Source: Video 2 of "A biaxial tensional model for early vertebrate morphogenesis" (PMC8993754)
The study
The authors film living chicken embryos by time-lapse microscopy and compare the tissue movements with two-dimensional computer simulations of a soft, viscous tissue with forces applied along lines. They are interested in how the general body form and the sensory organs of the head arise.

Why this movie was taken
It is one of the live recordings of normal development, chosen to follow the ear and eye regions in one embryo. It is a low-magnification, low-resolution view taken on a Leica Macro-fluo binocular. The image is a single greyscale panel; no treatment, fluorescent marker or stain is mentioned. The paper says the ear, the eyes and the amniotic sac can be followed, but nothing is labelled in the frames. Age of the embryo, frame interval, total duration and scale are not given, and no clock or scale bar is visible in the frames supplied. A black strip at the left of the last frame carries no image; it probably comes from shifting the picture.

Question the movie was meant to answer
How do the ear and eye regions change over time, and how does their timing compare?

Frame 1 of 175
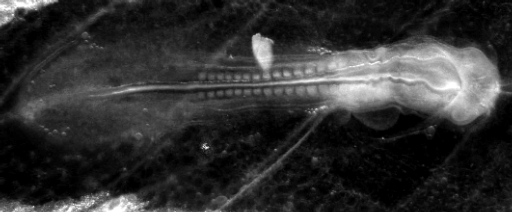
This is a living chick embryo, probably at about stage HH11-12, judging from roughly 13 or more clear somite pairs and my reading of the unlabelled anatomy. The head is furthest advanced, while the tail end is still laying down the axis. The neural tube runs along the midline and widens into the brain. Caudally it thins out into a diffuse region where, in chick embryos generally, progenitors keep adding neural and mesodermal tissue. Somites flank the tube, and the unsegmented mesoderm behind them has yet to divide. The heart tube already bulges to one side beneath the hindbrain, consistent with normal rightward looping if this is a dorsal view.

The eyes begin as outgrowths of the forebrain; the rounded lobes beside the head tip are probably optic vesicles. As known from other work, each vesicle contacts surface ectoderm, which thickens into lens while the vesicle folds into a cup. The ear instead begins as an ectodermal placode beside the hindbrain that invaginates and closes into a vesicle. A small indentation there may be the otic placode or early cup, but this is uncertain. A curved edge across the head may be the advancing amniotic fold. The movie will test how these ear and eye foldings compare in timing.

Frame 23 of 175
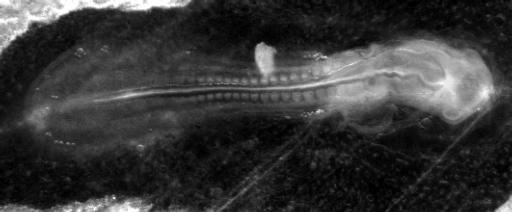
The head is beginning to turn and flex while the trunk stays nearly straight. The bright line along the brain curves more sharply and the head leans toward the heart side, gradually at first and more clearly by frame 23. This fits normal chick head torsion, which brings the right side uppermost. Flexure probably reflects unequal growth and tension along the neural tube; torsion may also involve the looping heart, but neither cause is tested here.

The ear starts to fold first. Beside the hindbrain, a dark dent on the heart side, probably the right otic pit, appears by about frame 12 and is a rounded hollow by 18-23, while the opposite indentation persists; the paired ectoderm is probably invaginating. The optic vesicle on that side keeps the smooth double contour it already had at frame 1, probably the vesicle wall just under the surface ectoderm, and shows no infolding. The opposite lobe merges into the head outline.

The arc across the head moves tailward farther than the ear or eye beside it, so turning alone does not explain it; it is probably the advancing amniotic head fold.

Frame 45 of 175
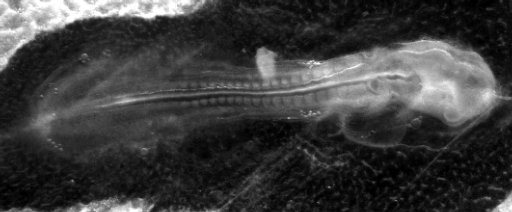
The head keeps rolling onto its left side, if this is the dorsal view assumed earlier, so the brain shows increasingly in profile while the trunk stays nearly straight. The bright line along the midbrain shortens because the curved margin crossing the head advances over it: the line ends at that margin in frame after frame, and the margin closes from about six to four otic-pit widths ahead of the ear. An opaque edge covering the brain strengthens the reading as amniotic head fold.

The heart-side otic pit gains a clear rounded rim by frames 30-34 and is a distinct dark hollow by frame 45, strengthening its identification as an invaginating cup; closure cannot be judged. The optic vesicle keeps its smooth, outward-curved inner contour and its size, so it is not yet folding. The ear therefore leads the eye here.

The heart swells. From frame 39 its outline becomes thin and sharp and expands smoothly outward, without the frame-to-frame flicker a sampled heartbeat would give. Filling, looping and growth could all contribute. Somites extend slightly farther tailward, suggesting continued segmentation.

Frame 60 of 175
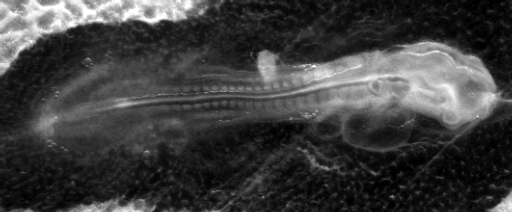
The amniotic head fold keeps growing toward the ear while the ear deepens and the trunk changes little. The curved margin creeps steadily tailward from about four to three pit widths ahead of the ear, but the otic cup hardly moves, so head rotation cannot be the cause. As known from other chick work, this fold is ectoderm plus somatic mesoderm and grows from head toward tail over the dorsal side (PMC3960272). It will enclose the embryo.

The otic rim, at first a crescent on its tailward side, now curves most of the way round a dark hollow, as expected of a deepening cup. The optic vesicle keeps the same small, smooth ring-like contour, with its outer wall still bulging toward the surface, so neither cup nor lens pit is forming yet. A darker channel becomes clearer in the bright tissue behind the eye, perhaps a brain cavity seen as the head rolls into profile.

The heart balloons smoothly until frame 56; from frame 57 its outline jumps in and out between frames, so contractions are first caught here. Whether it was quiet before, or beating too weakly to show, is unknown.

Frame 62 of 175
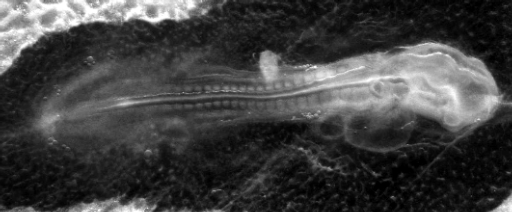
The heart is beating, while the ear, eye and trunk are essentially unchanged. The ballooned heart outline draws in toward the body at frame 61, its interior becoming paler and more uneven, then is broad again at frame 62. Growth could not reverse within one frame, so this supports the reading of the jumps that began at frame 57 as beat phase. In chick embryos of this age, the heart is a looped muscular tube, and waves of contraction pass from its inflow end toward the outflow. The frames probably catch it at scattered phases, so they give neither a heart rate nor the direction of the wave.

The otic rim and the optic vesicle contour keep their form, showing that organ folding is much slower than the heartbeat. The margin ahead of the ear may have edged tailward relative to the otic cup, continuing its creep, but the shift is too small to count by itself.

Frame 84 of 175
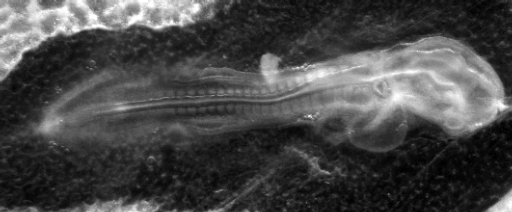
The ear forms a fully rimmed cup while the amniotic fold closes in on it. The otic rim, open toward the head at frame 60, wraps right round the hollow by about frames 72-84 and becomes teardrop-shaped, and the hollow darkens. The outline does not shrink, so the cup is deepening and gaining a front lip rather than visibly closing its mouth. The margin ahead narrows its gap from about three pit widths to one and gathers into a bright focus beside the ear. The optic vesicle contour keeps its smooth outer wall and size: the eye has still not begun to fold, and the ear is clearly ahead.

The tail region gains relief too: an oblique ridge beside the axis sharpens by frame 69, a fainter inner band follows, and the tail tip brightens. Undulating edges also emerge along the trunk flanks. These are probably lateral body folds or early amniotic folds, although a slight change in focus could contribute. A bright band at the heart's base strengthens by frames 77-84, perhaps from changing loop geometry or overlying membrane; beating prevents a firm growth reading.

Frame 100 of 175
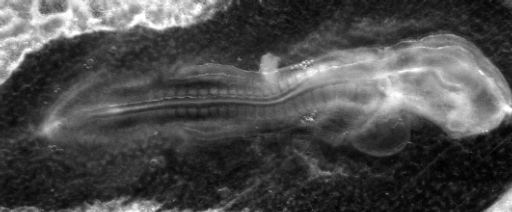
The amniotic head fold now reaches the ear and begins to override it. The head end shifts forward while the bright focus beside the ear, probably the gathered fold edge, stays nearly in place, so the otic region slides toward it. A droplet beside the fold edge ends up over the otic hollow by frames 88-100, as expected if the membrane margin is crossing the cup. The rim remains traceable, but the dark hollow pales through frames 92-97 and by frame 100 only a faint outline lies against the focus. Membrane cover could account for this, so fading is not proof of closure.

The optic vesicle contour keeps its size and smooth outer wall, slightly blurred by frame 100; the eye has not begun to fold.

The axis bends more sharply behind the hindbrain, and the somites there fan out on the heart side, suggesting that turning is spreading into the anterior trunk. Farther back, the tissue beside the somites darkens and the flank edges sharpen, consistent with deepening lateral folds. The heart outline shrinks and recovers between frames, as beating predicts.

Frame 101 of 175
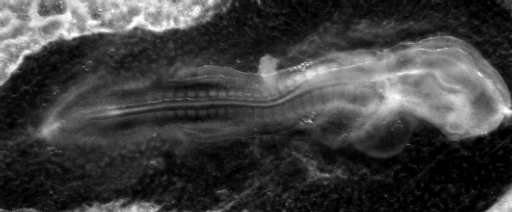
The embryo does not visibly change over this single step. The whole view is displaced slightly and dims at frame 101, over embryo and surroundings alike, so the darker heart interior does not show altered blood content. The ballooned loop keeps a broad, rounded outline, and any small difference in its edge lies within the frame-to-frame changes caused by beating; no particular segment can be seen contracting.

The optic vesicle contour keeps its size, oval shape and smooth outer wall, and the folded brain walls behind it keep their contours. The displacement is shared by head and trunk, so it is not further head turning. The bright focus still lies against the ear, whose faint rim can just be followed, and the amniotic fold shows no measurable advance. The ear is thus already a deep cup passing under the membrane while the eye remains an unfolded vesicle.

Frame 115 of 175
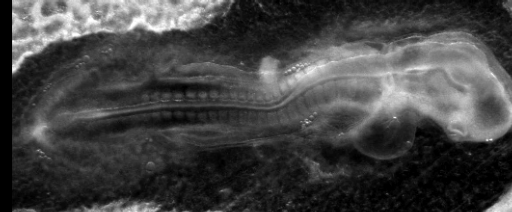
The eye begins to fold. From about frame 105 the outer wall of the optic vesicle, smooth until now, dents inward, and by frame 115 it is a bright crease arching into the cavity. This is probably the vesicle invaginating into a cup, with the lens ectoderm sinking in beside it; rolling of the head may sharpen the view. The ear had a deep, fully rimmed cup well before this.

Over the hindbrain, the fold margin sharpens from about frame 106 into a band running from the dorsal edge to the bright focus, as expected if the head fold now spans the neck. It crosses the ear, which shows inside the band as a narrow ring by frames 110-115; closure cannot be timed.

The body axis lengthens caudally: the tail tip moves away from the trunk somites, and clear pairs extend farther tailward, though better contrast may reveal some existing ones. Beside the tail, the oblique ridge broadens, and a second curved line emerges outside it by frames 110-115, probably a lateral or tail amniotic fold. The bend behind the hindbrain steepens, so turning continues. The heart outline swings with its beat.

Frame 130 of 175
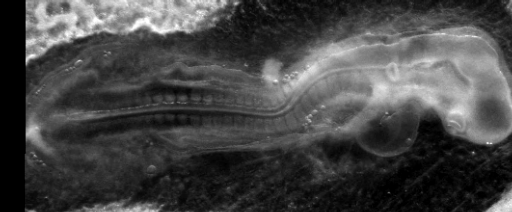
The optic cup deepens while the ear emerges from beneath the amniotic margin. The inward crease in the eye becomes a rounder, nested set of arcs by about frames 125-130: the folded wall sits well inside the vesicle's outer contour, as expected of a two-layered cup with the lens pit in its mouth. The fuller side view helps show this, but the inner wall had been smooth through all the earlier turning, so folding is the main change.

The amniotic head fold has probably swept past the ear. Its bright margin shifts tailward toward the anterior somites, while an oval ring sharpens from frame 120 and stands clear of it by frame 130. The ring is about as long as the earlier cup but narrower along the body axis, with a slit-like interior. That fits a cup with its mouth drawn in or a closed vesicle, though rotation and the overlying membrane could also alter the outline.

The bend behind the hindbrain steepens as turning spreads. Around the tail, the outer curved line becomes a longer, continuous arc, probably an amniotic fold, and the tail tip edges farther back. The heart outline only fluctuates with its beat.

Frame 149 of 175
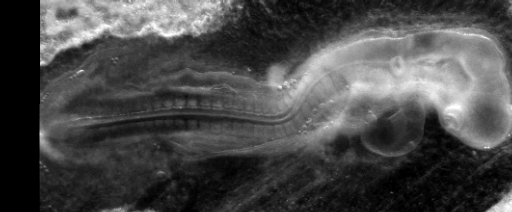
The lens takes shape inside the optic cup while the amniotic head fold advances over the anterior trunk. From about frame 133 the single crease in the eye parts into two contours around a darker space, and by frames 140-149 a small rounded body sits within a bright outer arc. This is probably the lens pit or vesicle nested in the cup; whether its mouth has sealed cannot be seen. The ear ring widens slightly and becomes rounder but changes much less, so the eye is still forming when the ear already has its compact outline.

The fold's curved margin moves across the fanned somites steadily from about frame 136, roughly doubling its distance from the ear ring by frame 149. The ring and somites shift much less, so this is not simply drift. The forebrain dips slightly farther on the ventral side and a notch in the head outline deepens, consistent with continuing cranial flexure.

The crinkled edge along the dorsal-side flank stands out more sharply from about frame 143, probably lateral fold relief. The heart is narrow at frames 133, 134 and 136 and full by 139, as beating predicts. The tail tip meets the image border, so axis growth cannot be judged.

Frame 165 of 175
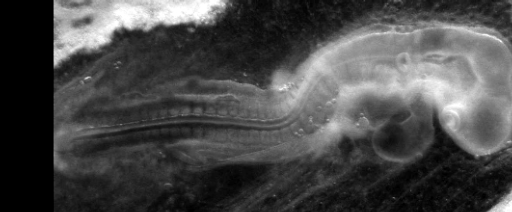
The head keeps bending on the trunk while its membrane moves back. From ear ring to lens, the distance hardly changes, but the line joining them swings downward as the forebrain tucks closer to the heart, so cranial and neck flexure probably continues. The pale margin, probably the amniotic head fold, creeps another step tailward over the fanned somites.

The eye goes on maturing: the lens contour becomes a rounder, more complete ring and stands farther out from the cup's inner wall. The ear ring stays compact, with a clearer dark interior at about frames 158-165. Neither closure can be dated.

The heart is narrow at frames 152 and 157 and full at 154 and 160, as in earlier beats. By frame 165 a darker compartment at its base stands out, perhaps the inflow or atrial limb, although filling phase could explain it.

Beside the tail, the gap between the outer fold and the opaque border tissue widens by only about a tenth. Expansion of the area pellucida could do this, but so could tension or retraction of the membrane.

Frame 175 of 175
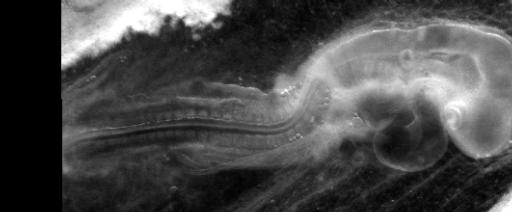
The heart keeps beating as the amniotic fold advances over the trunk. The loop is narrow at frames 167 and 172-173 and full at 168-170 and 175. If the frames are minutes apart, as the pace of segmentation suggests, many beats pass between them, so these are scattered phases rather than countable cycles. When full the loop is broader than at frame 165, with an internal contour separating two limbs. Chamber growth may contribute, but frame 165 may simply have caught partial filling.

The pale margin moves tailward over the fanned somites while the ear ring barely shifts. Droplets line up along it by frames 172-175, suggesting a physical edge, which supports the amniotic-fold reading. Beside the tail, the outer fold arc sharpens and its gap to the opaque border narrows. The border's earlier slight withdrawal has therefore not continued, making area pellucida expansion less secure.

The ear ring stays compact, though it blurs, and the lens remains nested in the cup. Over the whole movie the ear folds first, into a deep cup, while the optic vesicle stays smooth; the eye folds only from about frame 105, and its lens takes shape with the ear ring already in place.

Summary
The chick embryo reshapes itself by folding sheets, bending its axis and adding segments caudally. At frame 1 the head lies nearly in dorsal view, with smooth optic vesicles and a small heart bulge. From about frames 12-45 the head rolls toward profile, probably onto its left side, while the otic pit sinks in; by frames 72-84 it is a fully rimmed cup. The optic vesicle stays smooth until about frame 105, then its outer wall folds inward, and a lens takes shape inside the cup by 133-149. A membrane margin, probably the amniotic head fold, sweeps tailward throughout: over the midbrain at first, reaching the ear by about frames 88-100, clear of it by 120-130 and over the anterior trunk by 175. Turning spreads caudally, steepening the bend behind the hindbrain from about frame 100, while cranial flexure tucks the forebrain toward the heart. At least about eight more somite pairs become distinct caudally; at roughly 1.5 hours per pair in chick (PMC3960272), that suggests about half a day if all are new. The heart swells smoothly over frames 39-56, its beat first shows from frame 57, and by 175 it is a large loop with two visible limbs. Forces and cell behaviours were not measured.

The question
The ear folds before the eye. The otic pit appears by about frame 12, is distinct by 45 and is rimmed all round by 72-84. The ring-like contour in the eye is present from frame 1 and hardly changes to frame 100, so it is the optic vesicle, not a lens. Eye folding begins at about frame 105, gives nested cup contours by 125-130, and a lens body by 133-149. This agrees with the authors' own description that the eye forms while the ear is already formed. From frames 84 to 125 the ear outline narrows from a teardrop to a slit-like oval, then rounds up slightly; it never shrinks greatly. Neither closure is visible, and without a stated frame interval the timing is relative.

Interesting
The otic outline narrows and its hollow pales just as the presumed amniotic fold passes (frames 88-125). The membrane might help close the cup, or merely hide ordinary closure. The coincidence is clear, the causal link weak. Cutting the fold beforehand and sectioning timed embryos would test it.

The heart enlarges smoothly without visible beats (frames 39-56), then flickers from 57. Strong contractions may begin or resume there, perhaps after a pause caused by handling, or weaker earlier beats may not show. The change is measured, its cause unknown. Fast bursts of imaging at each time point would decide.

By frame 175 the fold margin lies close to the steep bend between the turned anterior body and the straighter trunk. Membrane tension could help drive turning, or both could simply progress caudally together. I am moderately sure of the association, not of its cause. Laser cuts with recoil measurements, or local fold removal, could separate these.

